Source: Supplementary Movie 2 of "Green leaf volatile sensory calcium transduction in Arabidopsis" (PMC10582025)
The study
The authors use wide-field real-time fluorescence imaging of whole living Arabidopsis plants to study how they respond to volatile organic compounds (VOCs) from injured plants.

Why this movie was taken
It tests exposure to volatiles from leaves being eaten by insects. The plant filmed is an intact, roughly two-week-old Arabidopsis (Col-0) expressing the calcium sensor GCaMP3 (green fluorescence, brighter when cytosolic calcium rises). It was first given air from an empty bottle for 10 min. A valve was then switched so that air (about 200 mL/min) came from a bottle holding cut tomato leaves and Spodoptera litura larvae; imaging began with this step. The larvae and tomato leaves are not in contact with the filmed plant. Single view; the printed clock runs from 0 to 1699 s over 341 frames, about 5 s apart. No scale bar is visible in the first and last frames, and the air tube and individual leaves are not labelled there.

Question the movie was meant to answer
Does cytosolic calcium in the receiver plant change during exposure to this air, and if so, where and when?

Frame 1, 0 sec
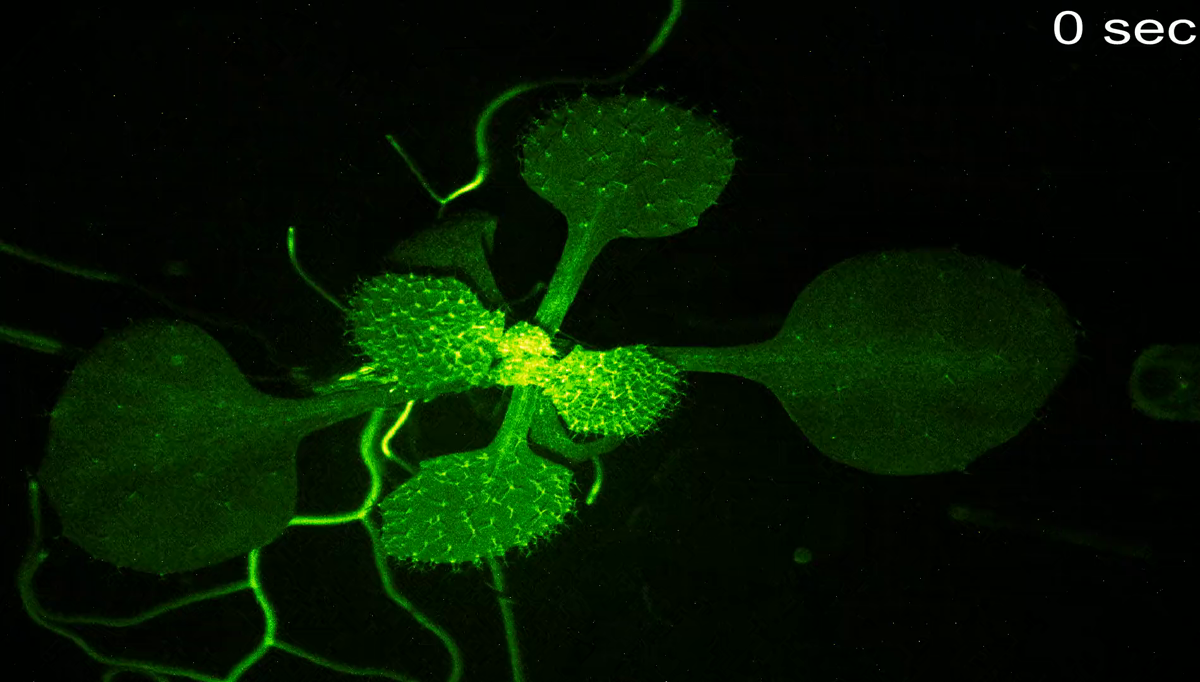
The system is an intact Arabidopsis rosette whose cells keep cytosolic calcium very low by pumping it into the vacuole, the ER and the cell wall, so that opening channels can quickly turn a stimulus into a calcium signal. GCaMP3 reports that signal by brightening when calcium binds its calmodulin domain. Chewed leaves release volatiles, including six-carbon green leaf volatiles, which in other work can enter neighbours through stomata and prime defence genes. Here only air links the larvae and tomato leaves to this plant, so the experiment asks whether airborne cues alone raise calcium, and in which leaves.

At the valve switch, the plant shows its starting pattern. The two large, opposite leaves, probably the first true leaves, are evenly dim; the younger leaves are brighter and studded with branched trichomes, and the crowded youngest tissue around the shoot apex is brightest. Two dim, partly hidden blades are probably cotyledons, and roots glow around the rosette. This gradient need not mean higher calcium in young tissue: small, densely packed, cytoplasm-rich cells and stronger reporter expression could produce it. Each leaf's own brightness is therefore its baseline. No leaf shows an obvious local patch or front of calcium, but one frame cannot establish that the plant is at rest.

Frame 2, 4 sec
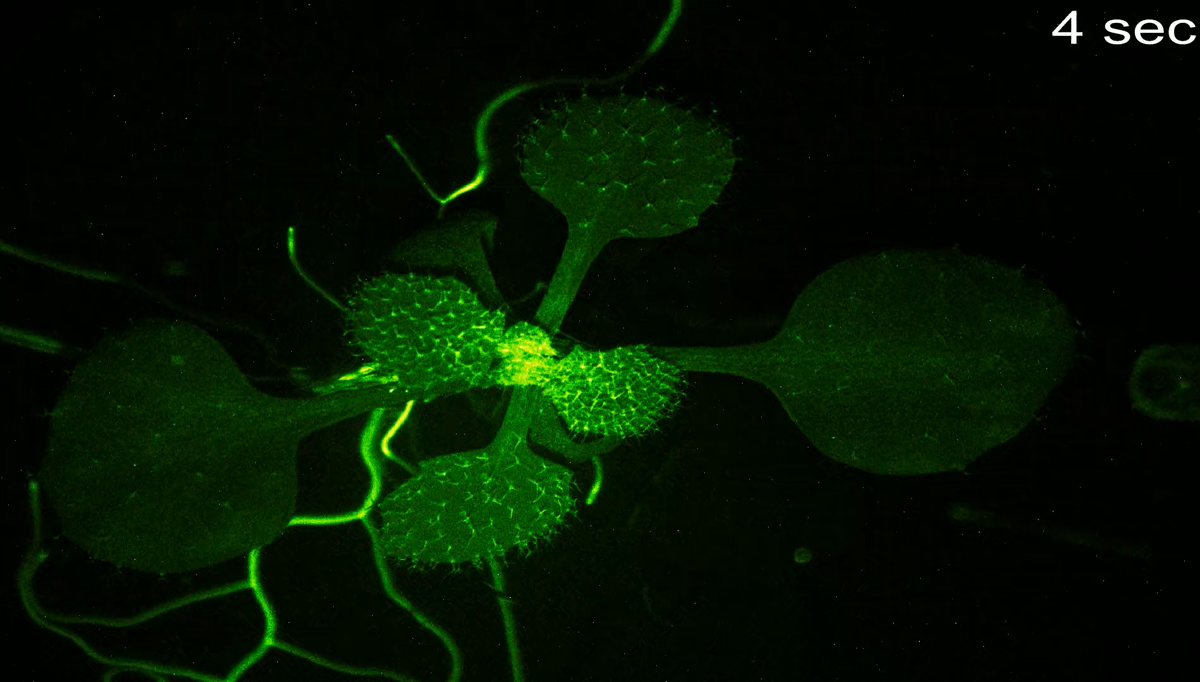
The green tissues have not answered the volatiles with a calcium rise. Every green organ instead dims within one frame: leaf blades and cotyledons lose roughly a fifth to a third of their signal, young and mature alike, the petioles a little more, and the apex about a fifth. The roots keep their brightness, and the trichomes now stand out against darker blades. A drop this synchronous, with no front or starting point, is hard to assign to odour entering through stomata or to a travelling signal.

Because the roots are spared, a simple loss of illumination or general GCaMP3 bleaching is unlikely. One guess is that chloroplasts respond to the start of excitation: chlorophyll fluorescence peaks and falls within seconds when dark-adapted leaves are lit, and some could leak into the detected signal. Calcium in leaf cells could also be settling after a disturbance; one channel cannot separate these. Another film of this study, with a different odour source, opens with the same dip in the shoot but not in its roots, which ties the drop to the start of imaging or air switching rather than to tomato odour. My earlier use of the opening frame as each leaf's baseline now looks unsafe; the dimmer level is a better provisional reference.

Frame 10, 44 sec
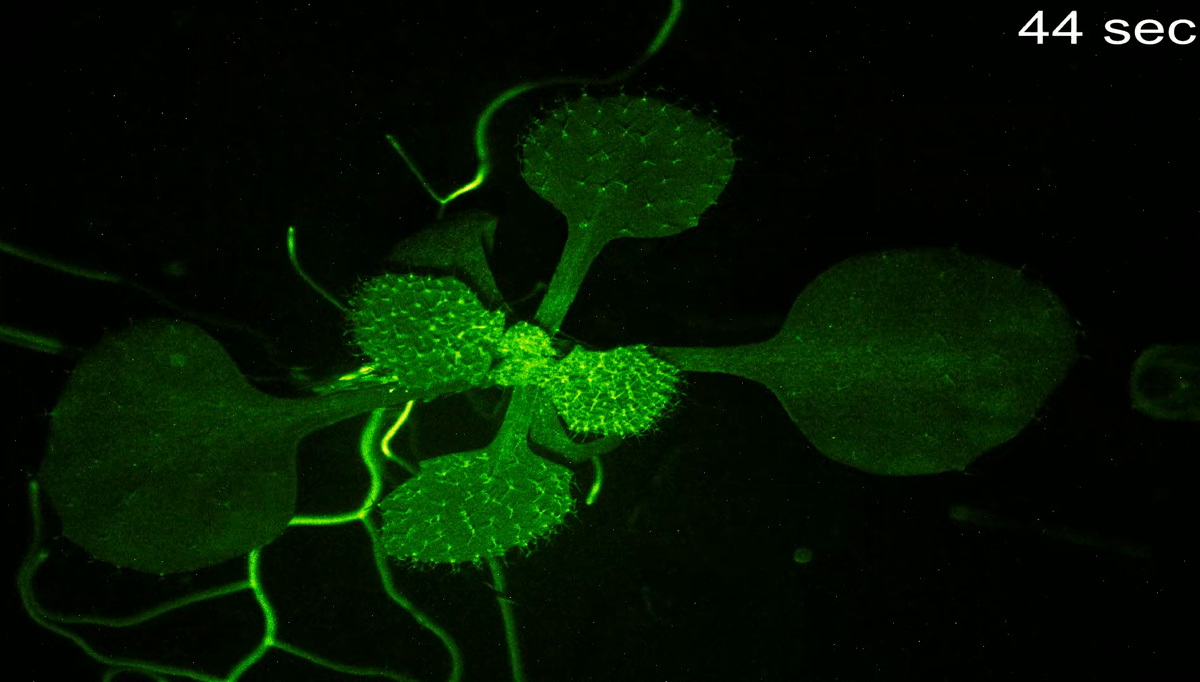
Different parts of the shoot now go separate ways. The apex keeps losing GCaMP3 signal until about 30 s, falling to about a third below its 4-second level, and has only begun to recover by 44 s. All the leaves reach their lowest point within about the first 20 s and then brighten together: by 44 s the small leaf beside the apex, the lower young leaf and both large leaves have each gained roughly 20 to 30 percent. The roots do not change. The large leaf on the tube side, if that object beyond its tip is the air outlet, also shows the first local event: patches in its outer half, one on each side of the midrib, brighten from about 9 s, are strongest near 19 s, and then fade into the general glow.

Opposite trends in neighbouring organs, with steady roots, argue against a lamp change. They could reflect calcium shifts in each organ, or chlorophyll fluorescence still adjusting to the excitation light. The patches are the best candidate for a local response, perhaps to airflow or first odour because they lie toward the outlet, but they last well under a minute and do not spread as a front. The dimmer level I proposed as reference is not steady either.

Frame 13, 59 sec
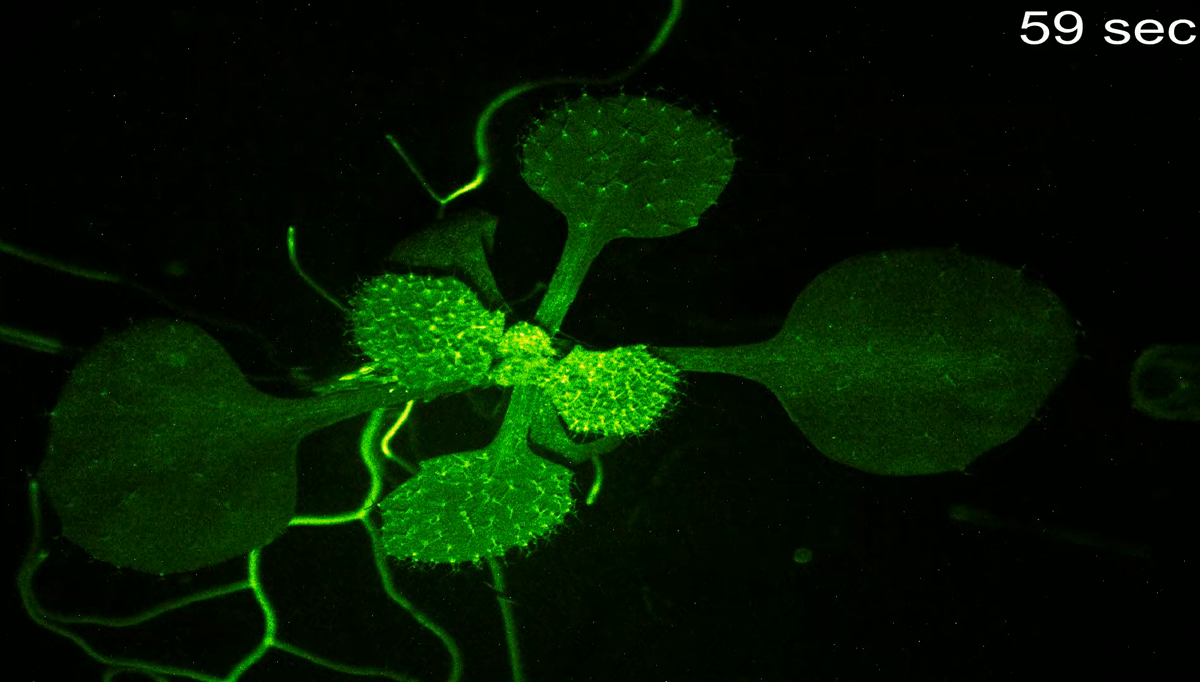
The whole shoot is now brightening smoothly, and the youngest tissues gain most, completing the reversal of the apex's earlier decline. Between 44 and 59 s the small leaf beside the apex and the opposite trichome-covered young leaf gain about a quarter in GCaMP3 signal, the apex and the lower young leaf nearly a fifth, and the large leaves 5 to 10 percent. The rise runs from frame to frame, with no pause and no sudden jump, and the roots do not take part.

A modest cytosolic calcium rise in young cells would fit, with trichomes and the surface between them brightening together. It would mean that entry or release exceeds pumping across many cells at once. An optical cause is not excluded: chlorophyll fluorescence also moves slowly for a minute or two after lighting starts, although the chlorophyll-rich mature leaves gain least. A change of lamp or detector gain should have lifted the equally bright roots.

The rise is shared by separate organs, so no wave is spreading from leaf to leaf. The tube-side leaf's early patches keep fading while its midrib region brightens, so they look less like the start of an odour response.

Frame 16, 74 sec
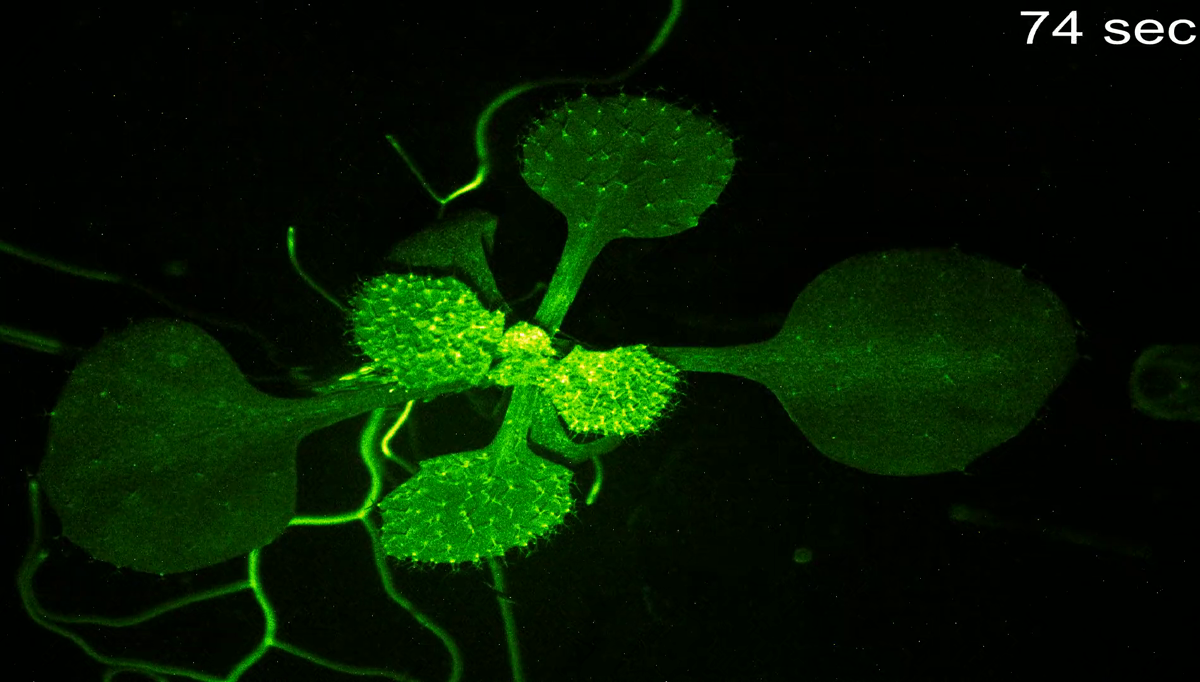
The shoot's slow brightening continues, consistent with cytosolic calcium still climbing in many cells but not proof of it. From 59 to 74 s the small leaf beside the apex and the opposite young leaf gain another fifth to a quarter, the apex and the lower young leaf nearly a fifth, and the large leaves about a tenth, across trichomes and blade together. The petioles rise too. Each organ gains a little in every frame, and the roots stay level.

If this is calcium, many cells are admitting or releasing a little at once, and influx is outpacing the pumps. Odour arriving in the shared air could do that, but uptake through stomata should probably differ in timing between leaves, whereas these organs keep the same time. A cue that reaches all green tissue at once, such as the excitation light, fits better: phototropins are known to raise cytosolic calcium after blue light (PMC4915525), and chlorophyll fluorescence would share the timing. No leaf shows a local origin or a spreading front, so a specific volatile response is not yet established.

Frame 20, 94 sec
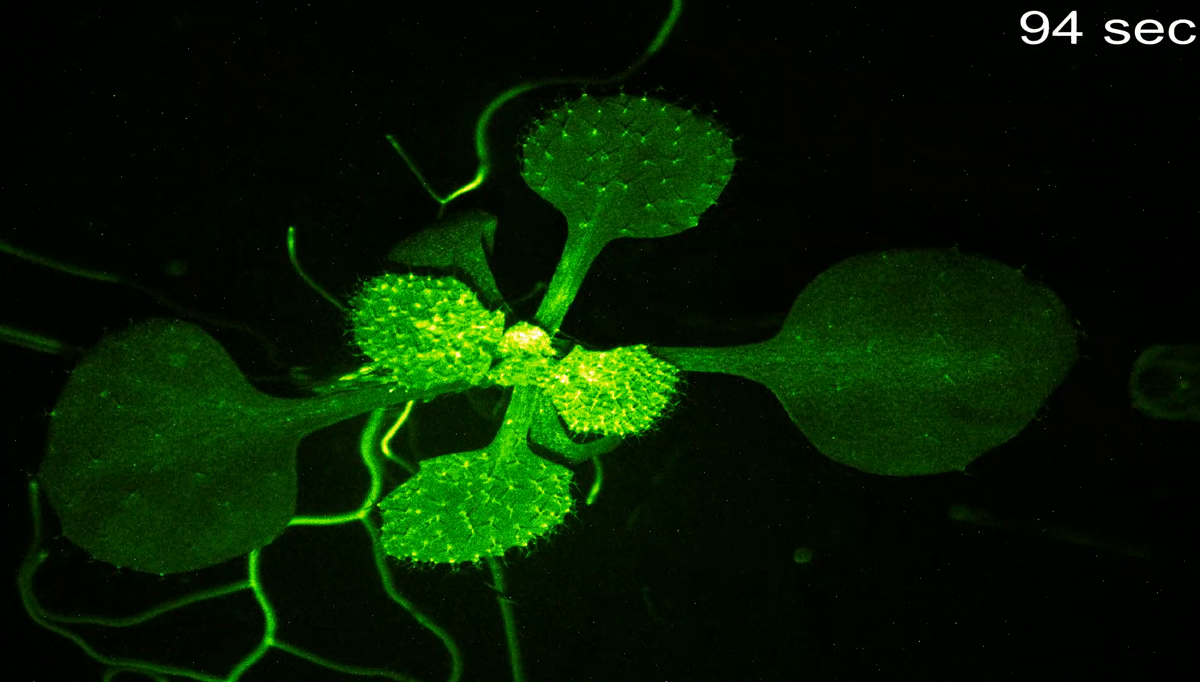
The youngest shoot tissues go on gaining GCaMP3 signal, but more slowly, so the process driving them is approaching a limit. From 74 to 94 s the apex, the small leaf beside it and the opposite young leaf gain another 15 to 20 percent, the lower young leaf somewhat less, and the large leaves 7 to 9 percent. The curves bend over together, and the roots remain steady.

If this is calcium, entry or release still keeps ahead of the pumps, but by a shrinking margin, without the fast rise and decay of a calcium spike. One smooth rise that slows at the same time in separate organs suggests a single shared cause acting since the start of imaging. Odour diffusing into leaves of different age and shape would hardly keep such common time, so I give more weight to the onset of light or airflow. Whether the signal is calcium or leaked chlorophyll fluorescence remains open. No mature leaf yet shows a lasting local start or spreading front, so a volatile response remains unproven.

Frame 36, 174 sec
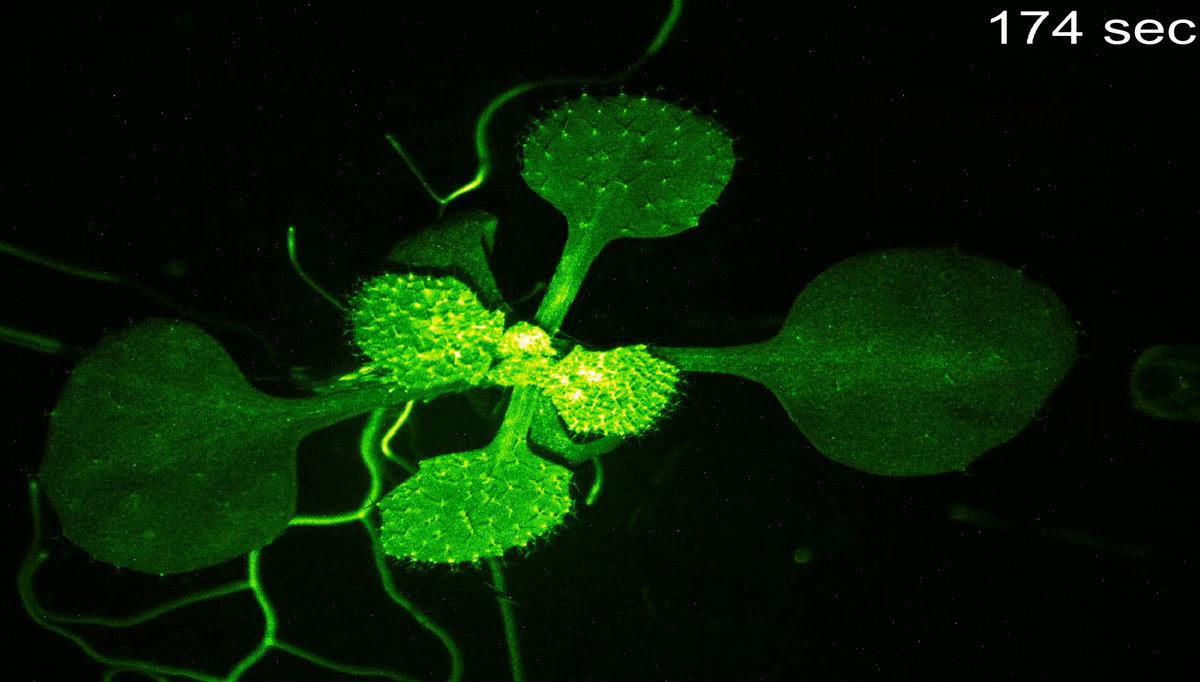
The shoot settles at a higher GCaMP3 level, consistent with cytosolic calcium reaching a new balance in which pumping again matches entry or release. The rise is mostly over by about 120 to 130 s. The apex and the small leaf beside it gain only a few percent more after 120 s, the opposite young leaf and the upper petiole peak near 140 s and slip back slightly, and the lower young leaf levels off by about 150 s. Compared with 4 s, the youngest leaves are now more than twice as bright, the large leaves about 1.7 times, the apex about a third brighter, and the roots unchanged.

A smooth S-shaped rise to a plateau in every green organ, with steady roots, is a shared adjustment rather than a series of signals. Another film of this study with a different odour source shows the same dip and slow recovery, whereas two others show no such opening dip, so starting conditions such as earlier lighting probably matter more than the odour. Slowly accumulating volatile is not excluded. Nearly three minutes after the switch no leaf shows a lasting local onset, spreading front or spike, so a volatile-triggered response is still unproven.

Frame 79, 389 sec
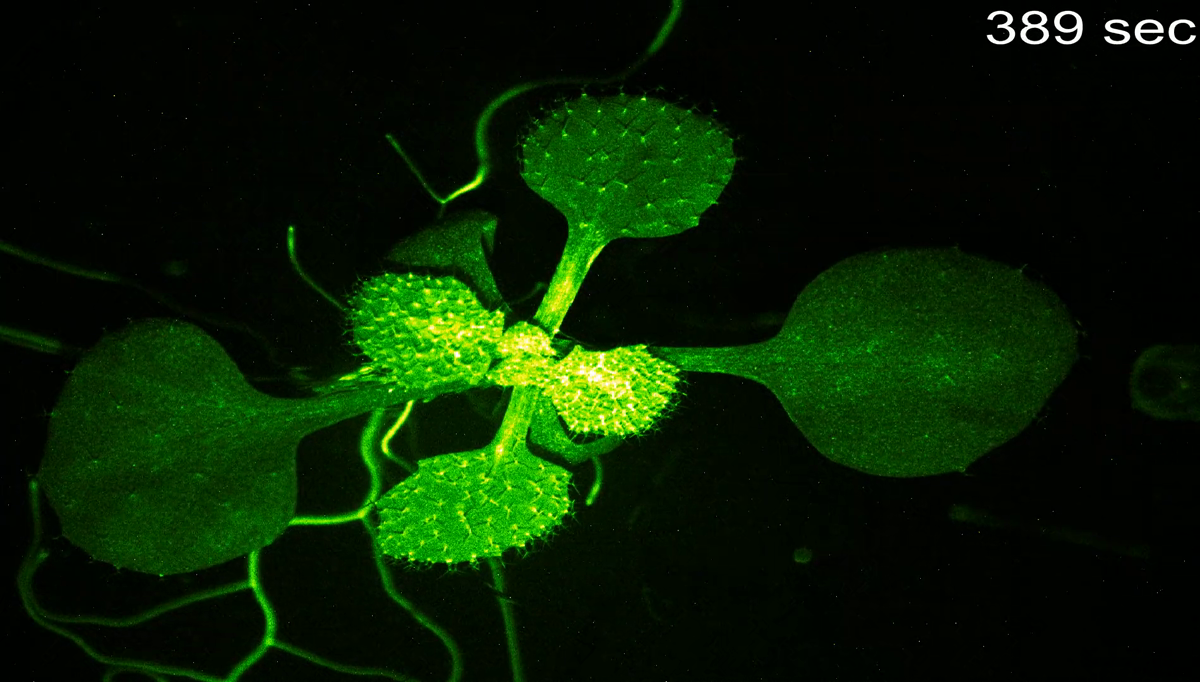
Single parts of the shoot now leave the plateau on their own, so calcium is probably climbing locally rather than across the plant. The outer half of the small leaf beside the apex is first: from about 200 s it gains roughly a quarter, levelling off by 300 s. Then the petioles of two young leaves respond. In the upper leaf a faint lengthwise streak strengthens from about 270 s, one petiole margin joins by 320 s, and by 389 s the petiole is well over half again as bright and still climbing. The lower leaf's petiole follows more weakly, mainly near its blade. Neither blade brightens to match, and the roots and large leaves stay nearly steady. The dome of the apex loses about a sixth of its peak brightness while the tissue below it gains slightly.

A gain change or lamp drift should not pick out petioles or half a leaf, so this favours a real cellular change. The streaks could lie along the vasculature, but the slow build-up over roughly two minutes is unlike the fast vascular waves known from wounding. Odour is possible, though stomata-rich blades would be expected to respond too; petioles strained by airflow or leaf movement remain an alternative, since the lower leaf shifts slightly over this interval.

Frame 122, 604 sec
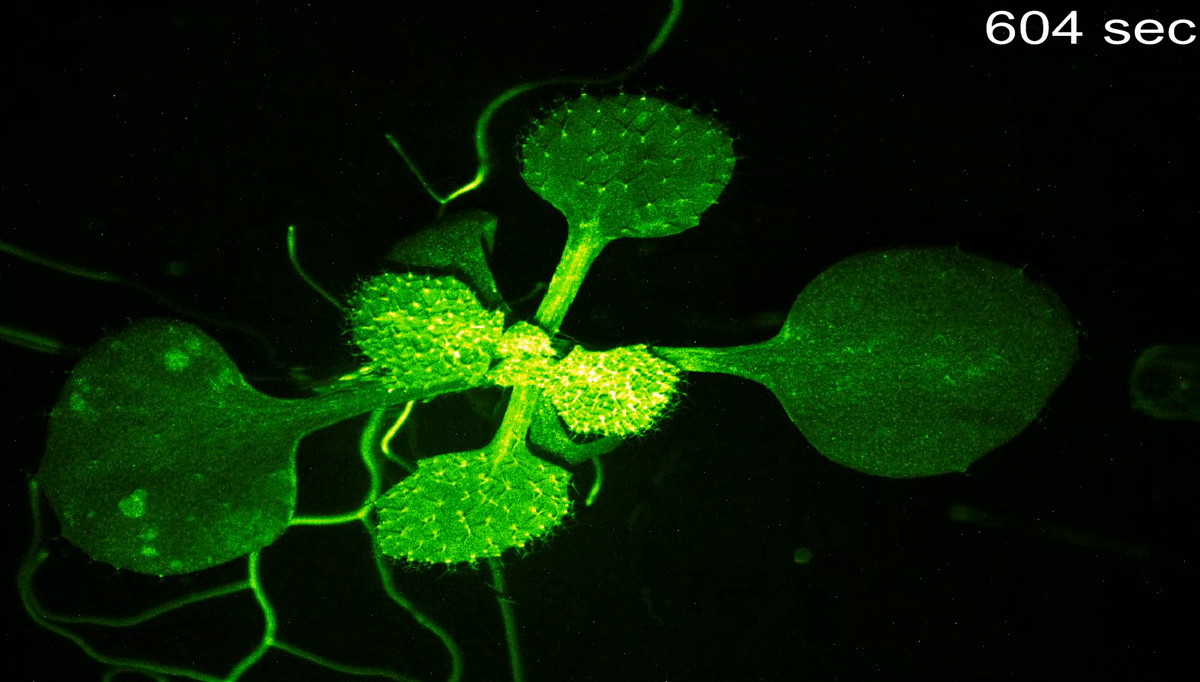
Groups of cells in one mature leaf now raise GCaMP3 signal on their own, the clearest sign yet of a real cytosolic calcium response. In the large leaf farther from the presumed air outlet, two spots on opposite halves of the blade and a third near the tip margin begin within seconds of each other, at about 430 to 435 s. They enlarge slowly and reach their greatest brightness between about 540 and 595 s; more appear toward the margins from about 510 s, and a diffuse area spreads near the lower basal edge. The tissue between them stays dim, so these look like separate starting points rather than one travelling front.

Patchy odour entry through stomata could explain this: cells beneath open pores would receive more volatile and begin calcium influx sooner. Small veins may also confine the patches, but neither stomata nor veins are resolved here. The upper young leaf starts a sharply bounded patch near its tip at about 460 s. Its petiole signal climbs to a peak near 480 s and then fades from the apex end, while the end toward the blade peaks only at about 620 s, so that rise moves slowly outward. The other large leaf brightens mainly along its petiole and blade base. The roots stay steady. Timing supports a volatile response without identifying the chemical.

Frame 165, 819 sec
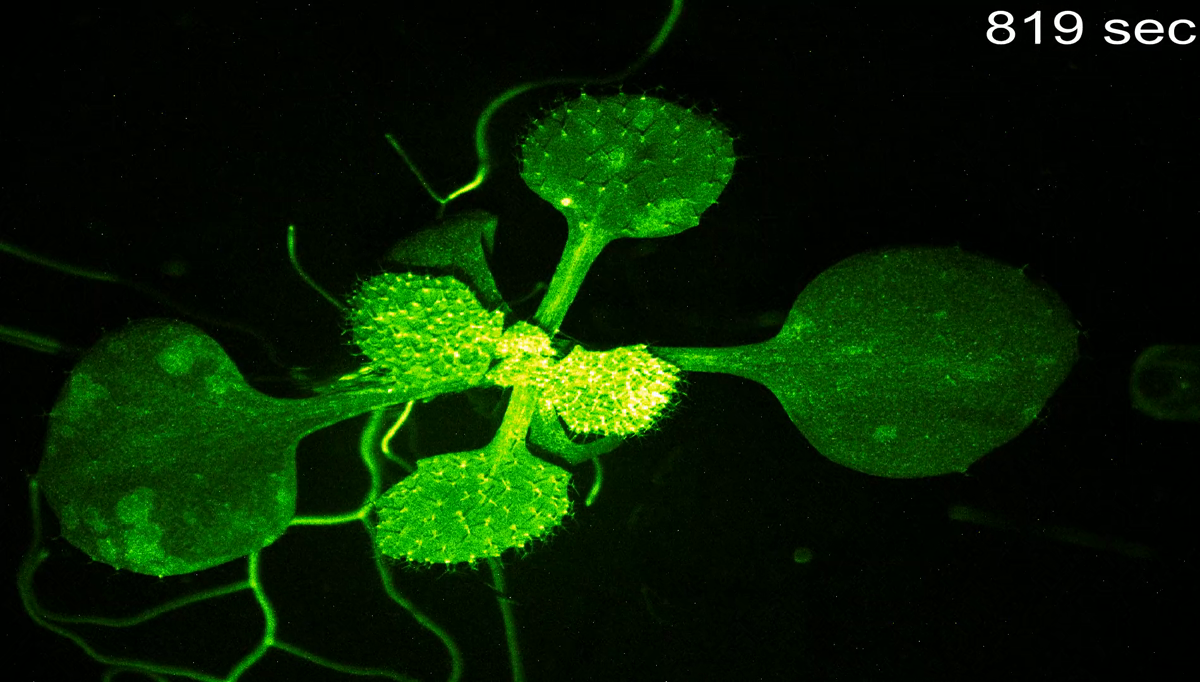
The calcium response is recruiting more cells and now reaches several leaves. In the large leaf farther from the presumed outlet, separate GCaMP3 patches widen slowly and merge: two spots in one half have joined by about 674 s, and those in the other half form a patch reaching toward the margin by 749 to 784 s. The first spots soften while a brighter rim forms around them, so early responders may already be pumping calcium out while neighbours start. The midrib region stays dim.

Growth over minutes fits odour diffusing sideways through air spaces, or cells passing a signal to neighbours; the blunt patch edges would suit small-vein boundaries, though veins are not resolved.

The upper young leaf's tip patch persists, its basal margin glows more strongly, and a central patch appears from about 640 s. A small, very bright spot ignites near its petiole at about 795 to 805 s. The petiole fades from the apex end, but its signal moves on into the blade base. These blade responses weaken my earlier objection to odour. The tube-side leaf follows: two spots on opposite halves arise at about 670 to 740 s, and an area at its blade base nearly doubles in brightness. It lags the opposite large leaf by roughly four minutes, so nearness to the outlet does not set the timing. The outer half of the small leaf beside the apex also climbs. Roots stay steady.

